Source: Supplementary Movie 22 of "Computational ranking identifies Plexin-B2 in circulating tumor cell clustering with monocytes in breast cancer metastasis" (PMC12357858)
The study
The authors alter PLXNB2 in breast cancer cells, or sort cells by its surface level, and test how tumour cells interact with each other and with white blood cells, in culture and in mice.

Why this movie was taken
It is one of a pair of co-cultures of tumour cells sorted by PLXNB2 level; this is the PLXNB2-low half, and the PLXNB2-high half is a separate movie. Tumour cells (green, Luc2-eGFP label) come from TN1, a patient-derived xenograft of human triple-negative breast cancer. They are mixed with THP1 human monocytic cells (yellow to orange here; the dye is not named). The methods give 1 tumour cell to 4 immune cells for such mixtures, and the text says collagen-coated plates for this experiment. Single panel, IncuCyte live-cell imager, 9 frames; no clock is printed and the frame interval is not given. Scale bar 300 µm; field 1.70 x 1.27 mm.

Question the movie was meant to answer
How are PLXNB2-low tumour cells and monocytes arranged relative to one another over time, and does this change?

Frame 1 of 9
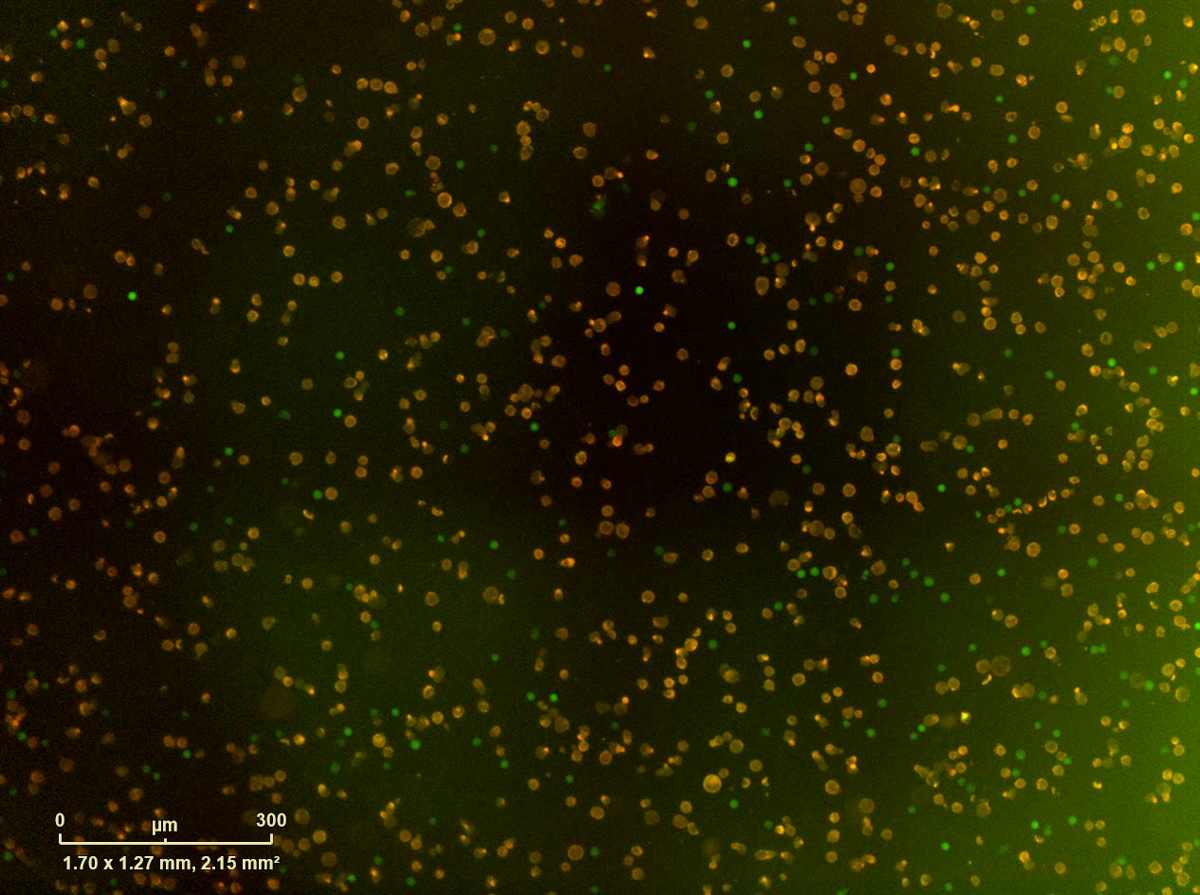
This co-culture tests whether tumour cells and white blood cells hold on to one another. Plexin-B2 is a surface receptor for class 4 semaphorins. In other systems it acts through Rap and Rho GTPases, changing adhesion, the actin cortex and cell tension (in stem cells, PMC8517024). Monocytes can carry such semaphorins, so contact could engage the receptor directly. TN1 cells sorted for low PLXNB2 should show how much association remains when little receptor is available, though only the PLXNB2-high movie can supply the comparison.

At this point the two populations are intermixed and largely dispersed, as expected soon after seeding. The THP-1 monocytes clearly outnumber the tumour cells, in keeping with the planned excess. They are round, as these normally non-adherent cells usually are, and their dye marks the rim, often with a bright cap on one side that may be a polarised pole or gathered membrane. The eGFP-filled tumour cells are smaller and nearly all round and unspread, so they have probably not yet established firm adhesion to collagen. One irregular, wedge-shaped eGFP patch near the sparse centre is the exception, either an attached cell or a damaged one. Most tumour cells sit alone, with only a few touching each other. Roughly a third lie within reach of a monocyte, little more than chance would give, and uneven background makes dim tumour cells harder to count along one side.

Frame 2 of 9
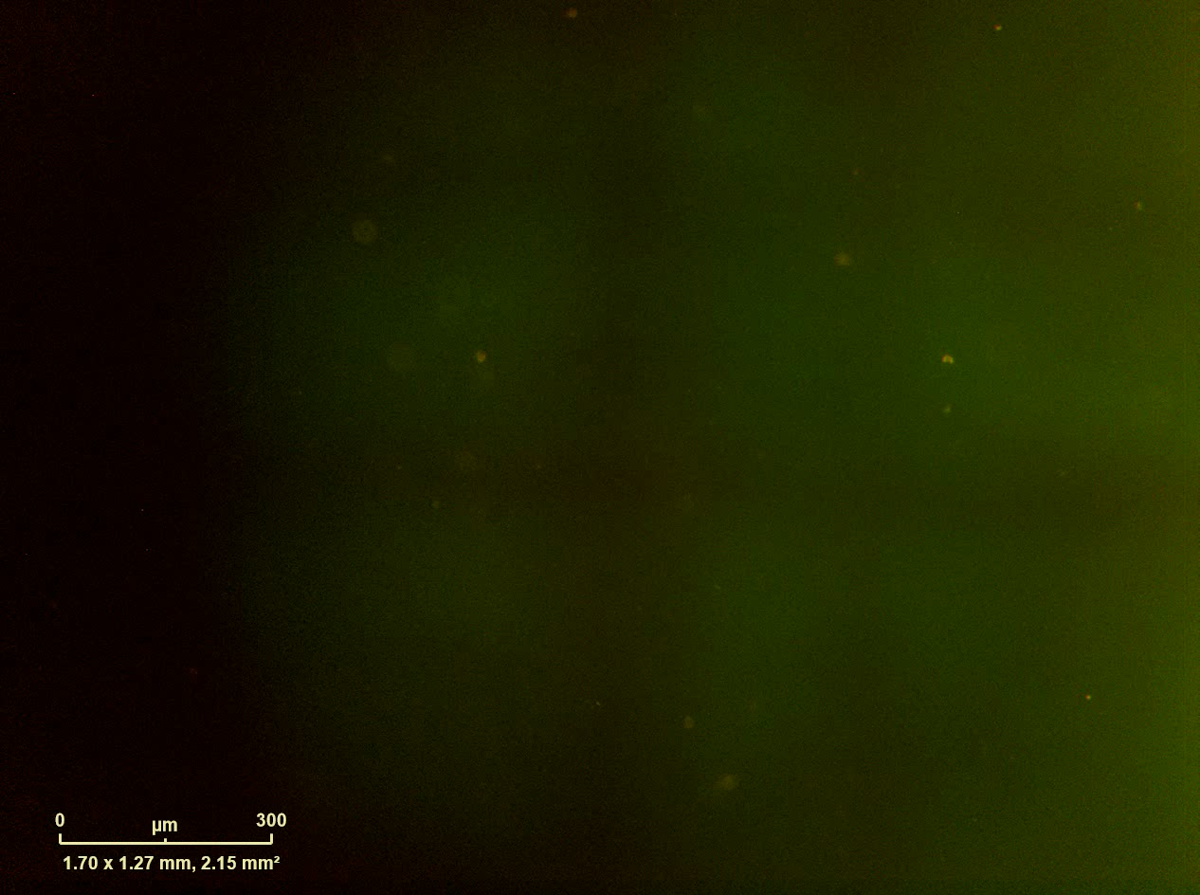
This frame cannot show how the tumour cells and monocytes are arranged, because nearly all of both populations have dropped out of view together. Only a few faint, blurred discs and small bright specks remain over a diffuse haze. Biology alone is an unlikely cause. Dying cells would be expected to leave fragments, and loss of eGFP in tumour cells would not also erase the separate dye in THP-1 cells. The imager has probably focused away from the cell layer. A few remaining objects, including a small crescent like the monocytes' bright caps, may be cells or debris suspended at another height.

Real displacement is the main alternative: THP-1 cells normally float, and the round tumour cells may not yet have gripped the collagen, so fluid movement could sweep both aside. If the dispersed layer returns, focus becomes the likelier explanation. Nothing here bears on PLXNB2-dependent adhesion.

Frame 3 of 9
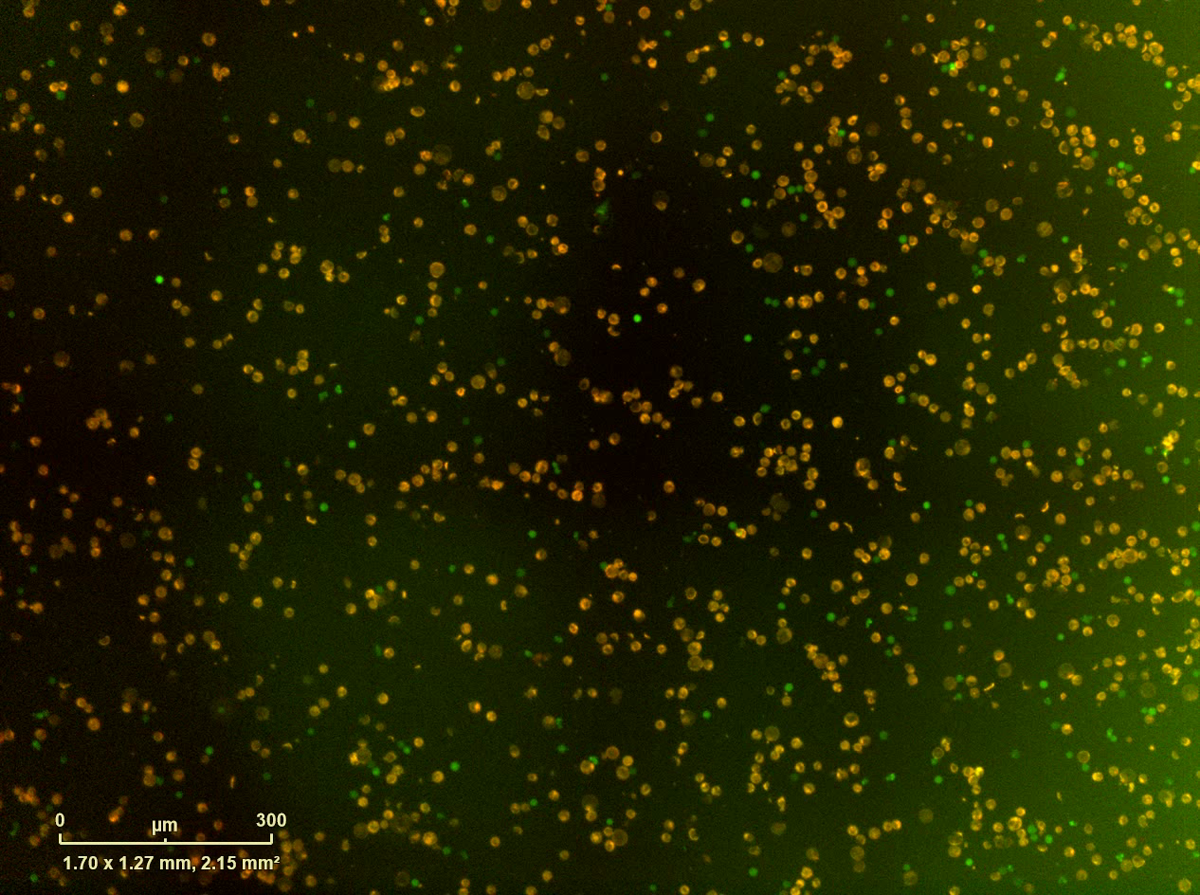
The co-culture is still largely a dispersed mixture, and the return of both populations makes lost focus the best explanation for the empty previous frame; mass death or wash-out would not readily restore a layer this dense. Monocytes again far outnumber tumour cells and remain round, with dye at the rim and in one-sided caps. They have begun to aggregate, sitting in pairs, short chains or loose groups made mostly of monocytes. In other leukocytes, integrins such as LFA-1 hold cells together through ICAMs (PMC10886500), but settling at this density could also bring them together.

The PLXNB2-low tumour cells are mainly single or in occasional pairs, yet about half now lie within reach of a monocyte, against roughly a quarter expected for random positions. Near the top, one mixed group has already assembled from about eight monocytes with three tumour cells against it, where cells were scattered in frame 1. Nearly all tumour cells stay compact, suggesting weak collagen engagement or poor viability after sorting; the irregular eGFP patch keeps its place and could be a spread cell or a damaged one. Association has therefore started, but monocyte clumping could account for much of it, and low PLXNB2 cannot be credited or blamed from this movie alone.

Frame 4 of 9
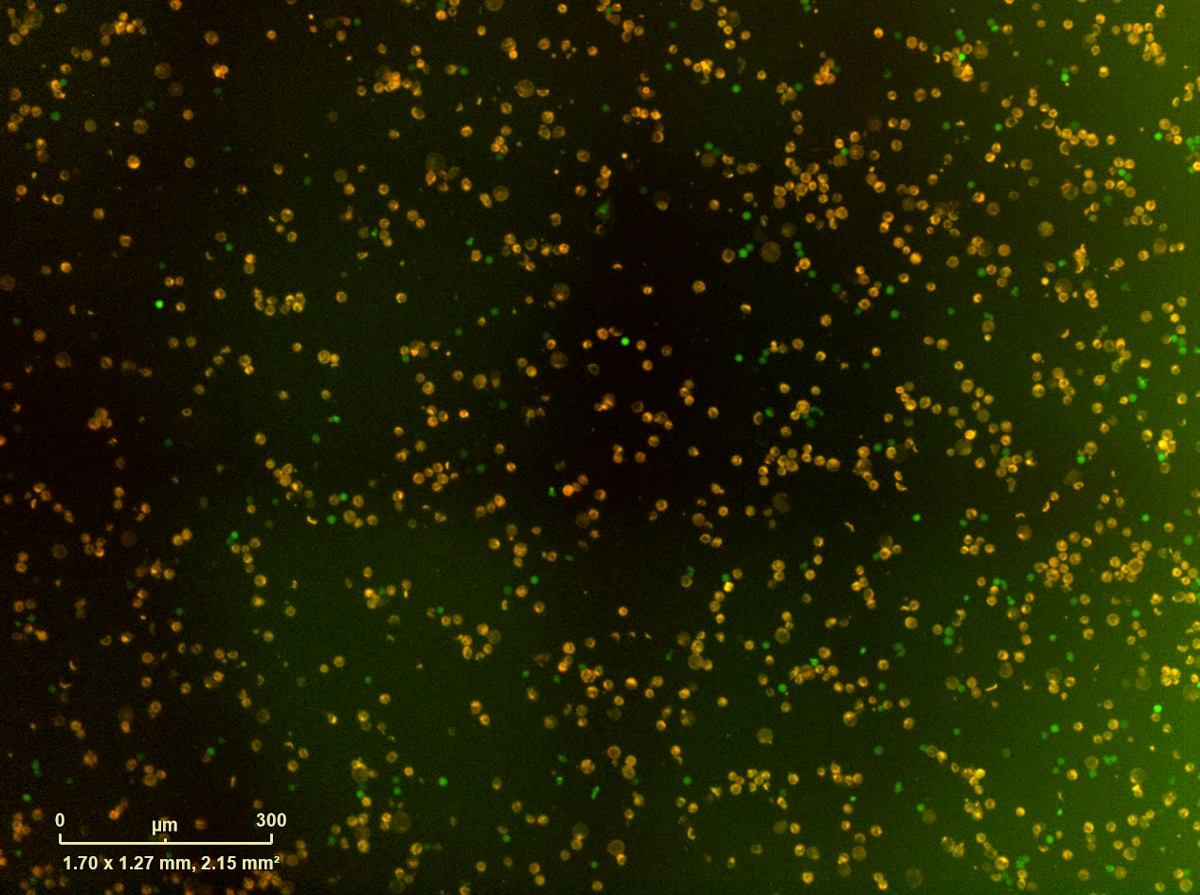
Most tumour cells are drifting together while a large share of the monocytes holds position. Two bright eGFP tumour cells in the sparse centre and toward one side have each moved roughly 35 µm in a similar direction, still round and unspread, and the tumour population as a whole shows the same shift of about 40 µm; only about a tenth stayed put. A shared direction points to loosely held cells rolling or drifting in the medium, since crawling would usually need traction on collagen and would scatter.

Roughly a third of the dye-positive objects did not move, including several large pale discs and thin crescents, so these are probably adherent, or are damaged cells or membrane remnants stuck to the plate. Some crescents may therefore not be the polarised monocytes suggested earlier. The irregular eGFP patch also stays put, supporting attachment.

One central THP-1 group persists while other monocytes line up beside it. Near the top, the mixed group has tightened into a knot, with a tumour cell among its monocytes and others at its edge, and low in the field tumour cells touch a THP-1 chain. Right of the sparse centre, a drifting tumour cell appears to have come to rest against a stationary one, making a pair. Contacts thus form by collision, but lasting adhesion is not yet established.

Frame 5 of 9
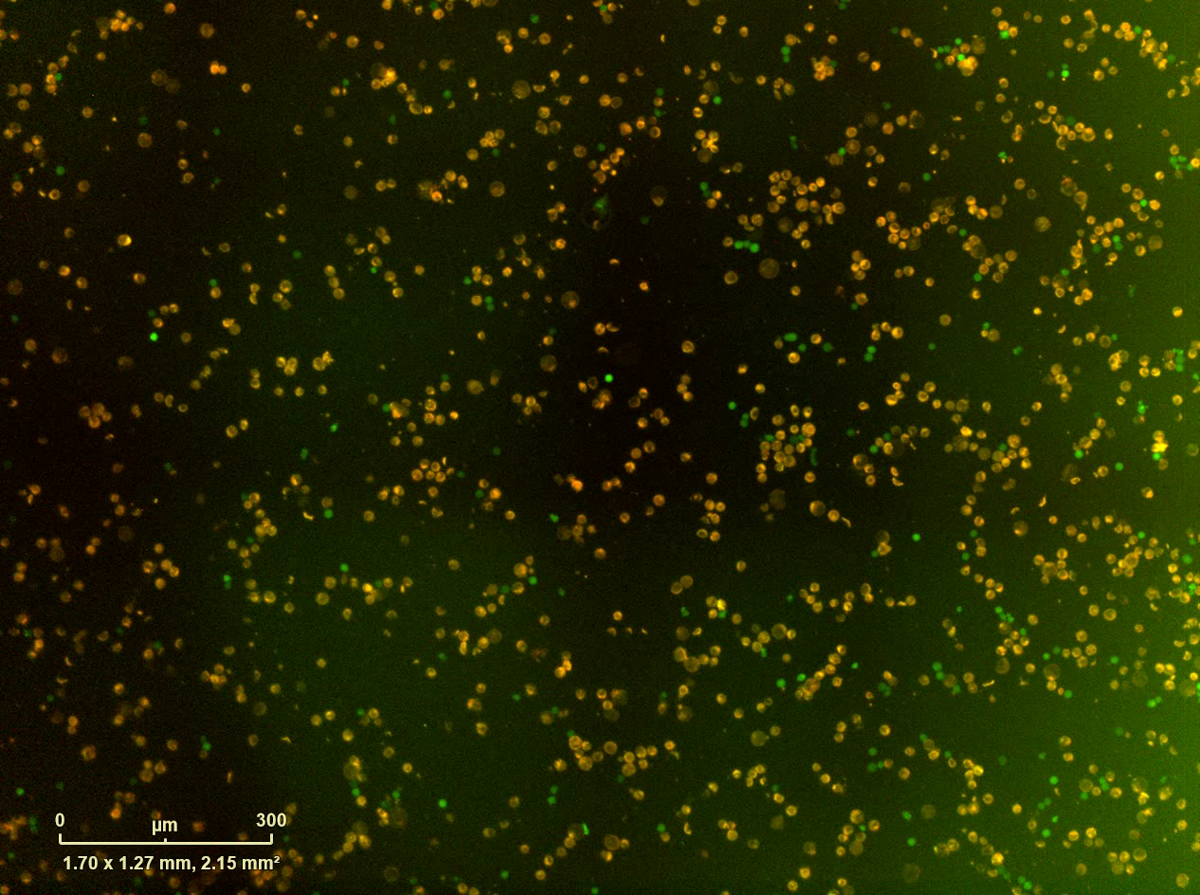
The loosely held tumour cells are still drifting, and the monocytes are gathering into larger groups. The two bright eGFP tumour cells tracked earlier each travel roughly 50 to 60 µm, again in nearly the same direction and still round, which further supports passive carriage in the medium over independent crawling. The irregular eGFP patch and several crescents barely move, so the whole field has not shifted. However, one large pale disc is displaced by about 20 µm, so not all of those discs are firmly attached.

Right of centre, a row of THP-1 cells and scattered monocytes beside it now form a loose group of about 20, with a few eGFP tumour cells at its edge and between its members. The mixed knot near the top is tighter and has drawn more tumour cells to its edge, about five in all. Drifting cells probably met slower ones and stuck weakly, perhaps through monocyte adhesion molecules. Nearly a quarter of tumour cells beside monocytes kept their place, against under a tenth of those away from them, which fits such holding.

Tumour cells also collect each other: a third appears to have joined the earlier pair, making a short row of three. Elsewhere PLXNB2-low cells remain mostly single or in pairs, so selective tumour-monocyte binding is not established.

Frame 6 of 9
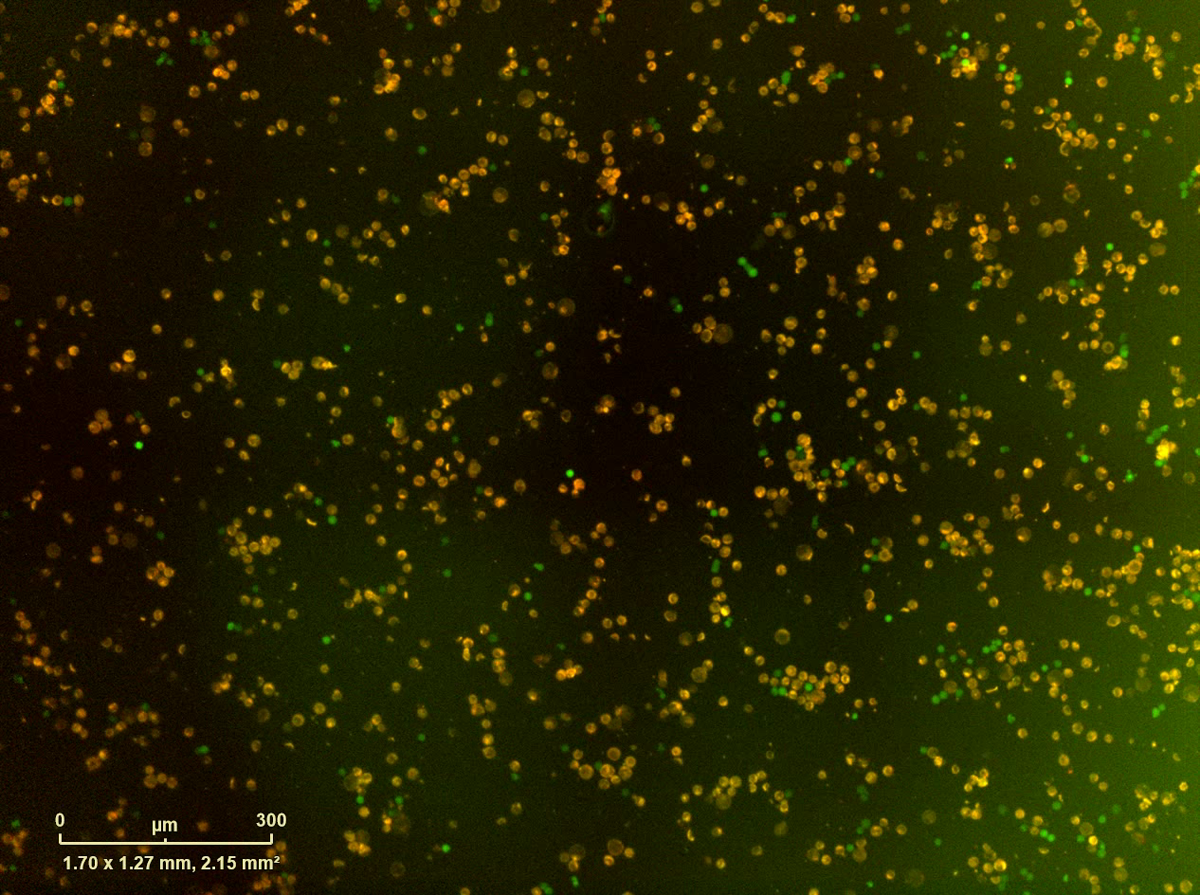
The co-culture is gathering into denser mixed groups while loosely held cells keep drifting. If I have matched them correctly, the two bright eGFP tumour cells each travelled about 150 µm in nearly the same direction, close to three times the previous step. They are still round, and the irregular eGFP patch and several crescents hold position, so passive transport remains likelier than crawling. Both now lie beside monocytes, which may simply be where they came to rest. The patch itself has extended a thin eGFP rim around a dark area holding a dye-positive fragment, which could be a ballooning membrane on a damaged cell or a thin spread margin.

Low in the field, a THP-1 chain has folded into a compact cluster around the same core, with several PLXNB2-low cells along one side and among its members. The group right of centre has changed shape, with tumour cells among its extensions, so its contacts are probably weak and exchangeable. Low PLXNB2 therefore does not exclude mixed clustering, though monocyte cohesion could be trapping passing tumour cells. The three-cell tumour row has turned and moved but stayed together, suggesting that contacts made by collision have become adhesive. Many tumour cells remain single.

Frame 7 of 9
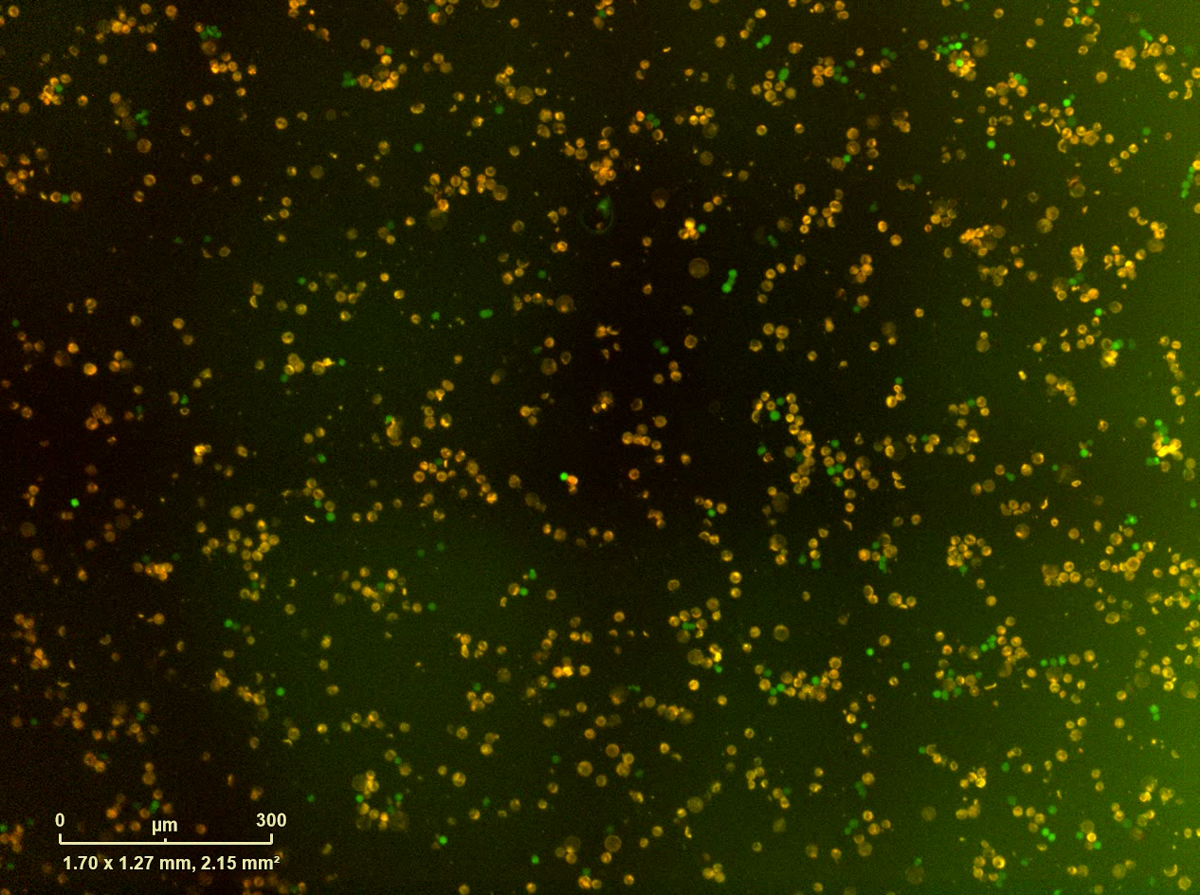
The loosely held cells are still being carried about, but many more tumour cells are now held in place. About a third kept their position over this step, twice the share in the previous one, and those beside monocytes did so somewhat more often than those away from them. The two bright eGFP tumour cells, which had moved together, have parted: the one toward the sparse side travelled on about 120 µm, so transport has not stopped, while the central one shifted only about 10 µm and now touches the small dye-positive group beside it. Weak adhesion to monocytes could explain this, but so could uneven flow or growing grip on the collagen.

Right of centre, THP-1 cells have strung into a long curved chain that joins neighbours previously apart. Several PLXNB2-low cells nearby barely moved, and one is now partly enclosed by monocytes, so monocytes rearranged around tumour cells as well as trapping passing ones. The compact cluster low in the field has loosened into a row with tumour cells mainly at one end, supporting exchangeable contacts. The three-cell tumour row turned again and drifted about 30 µm intact, strengthening the case for tumour-tumour cohesion. Many tumour cells remain outside mixed groups.

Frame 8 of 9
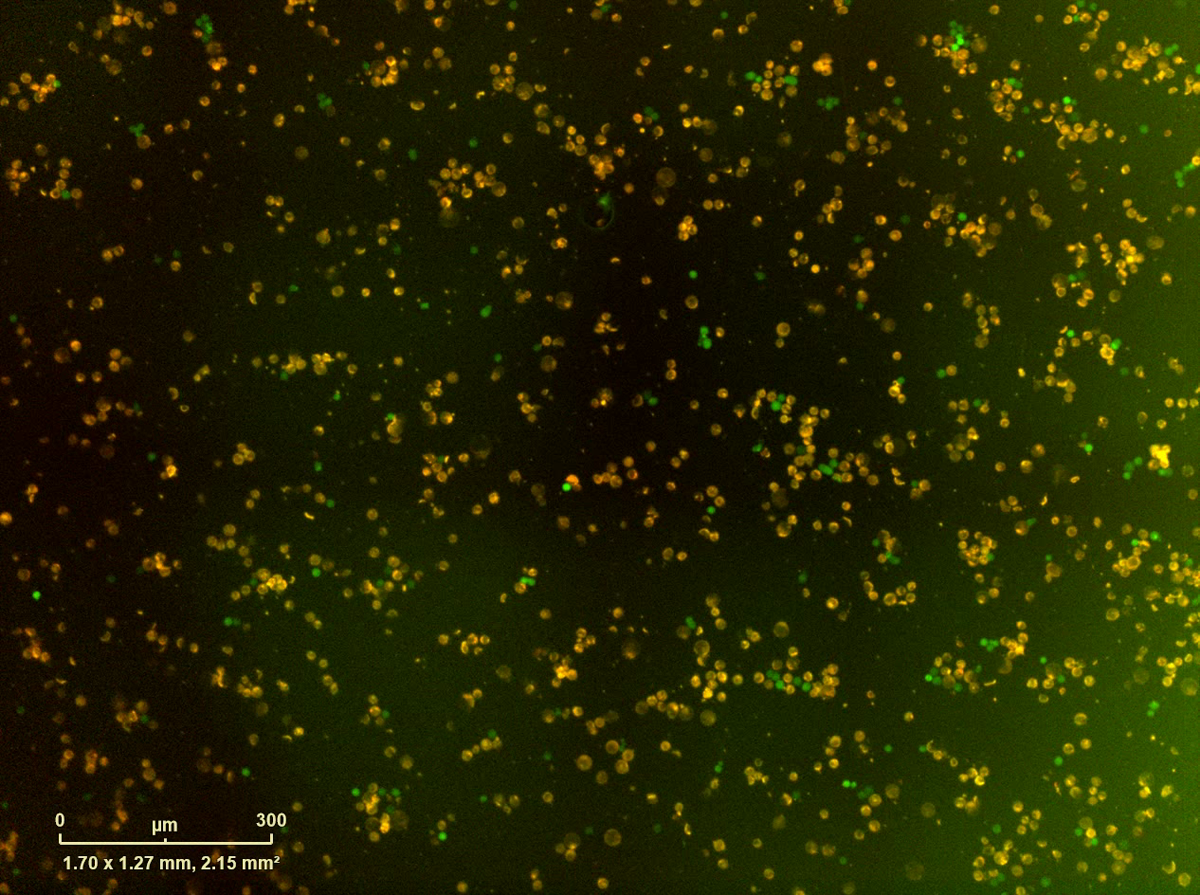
Some mixed contacts are now outlasting the drift, while others give way. The bright central eGFP cell shifted only about 15 to 20 µm and swung around the same small dye-positive group without leaving it, while its former companion travelled roughly 140 µm, still round. This strengthens the case for a weak, pivoting attachment, although local grip on collagen remains possible. The three-cell tumour group moved about 90 µm and folded more compactly without breaking up, so its tumour-tumour contacts withstand transport.

Right of centre, the long THP-1 chain has lost its bridge to neighbouring monocytes, but its core and several enclosed PLXNB2-low cells remain. Low in the field, tumour cells now occupy the middle of the mixed row, with monocytes at both ends. Near the top, one mixed group has gained monocytes and probably a drifting tumour pair, and in another the tumour cells have gathered into a clump against the monocyte knot. Between them, three or four tumour cells that had lain against a THP-1 knot now sit together about 30 µm clear of it, so there tumour cells stayed with each other and not with the monocytes. Contacts therefore persist locally while partners exchange, probably through capture and weak adhesion. Many tumour cells remain outside, so mixing is still partial.

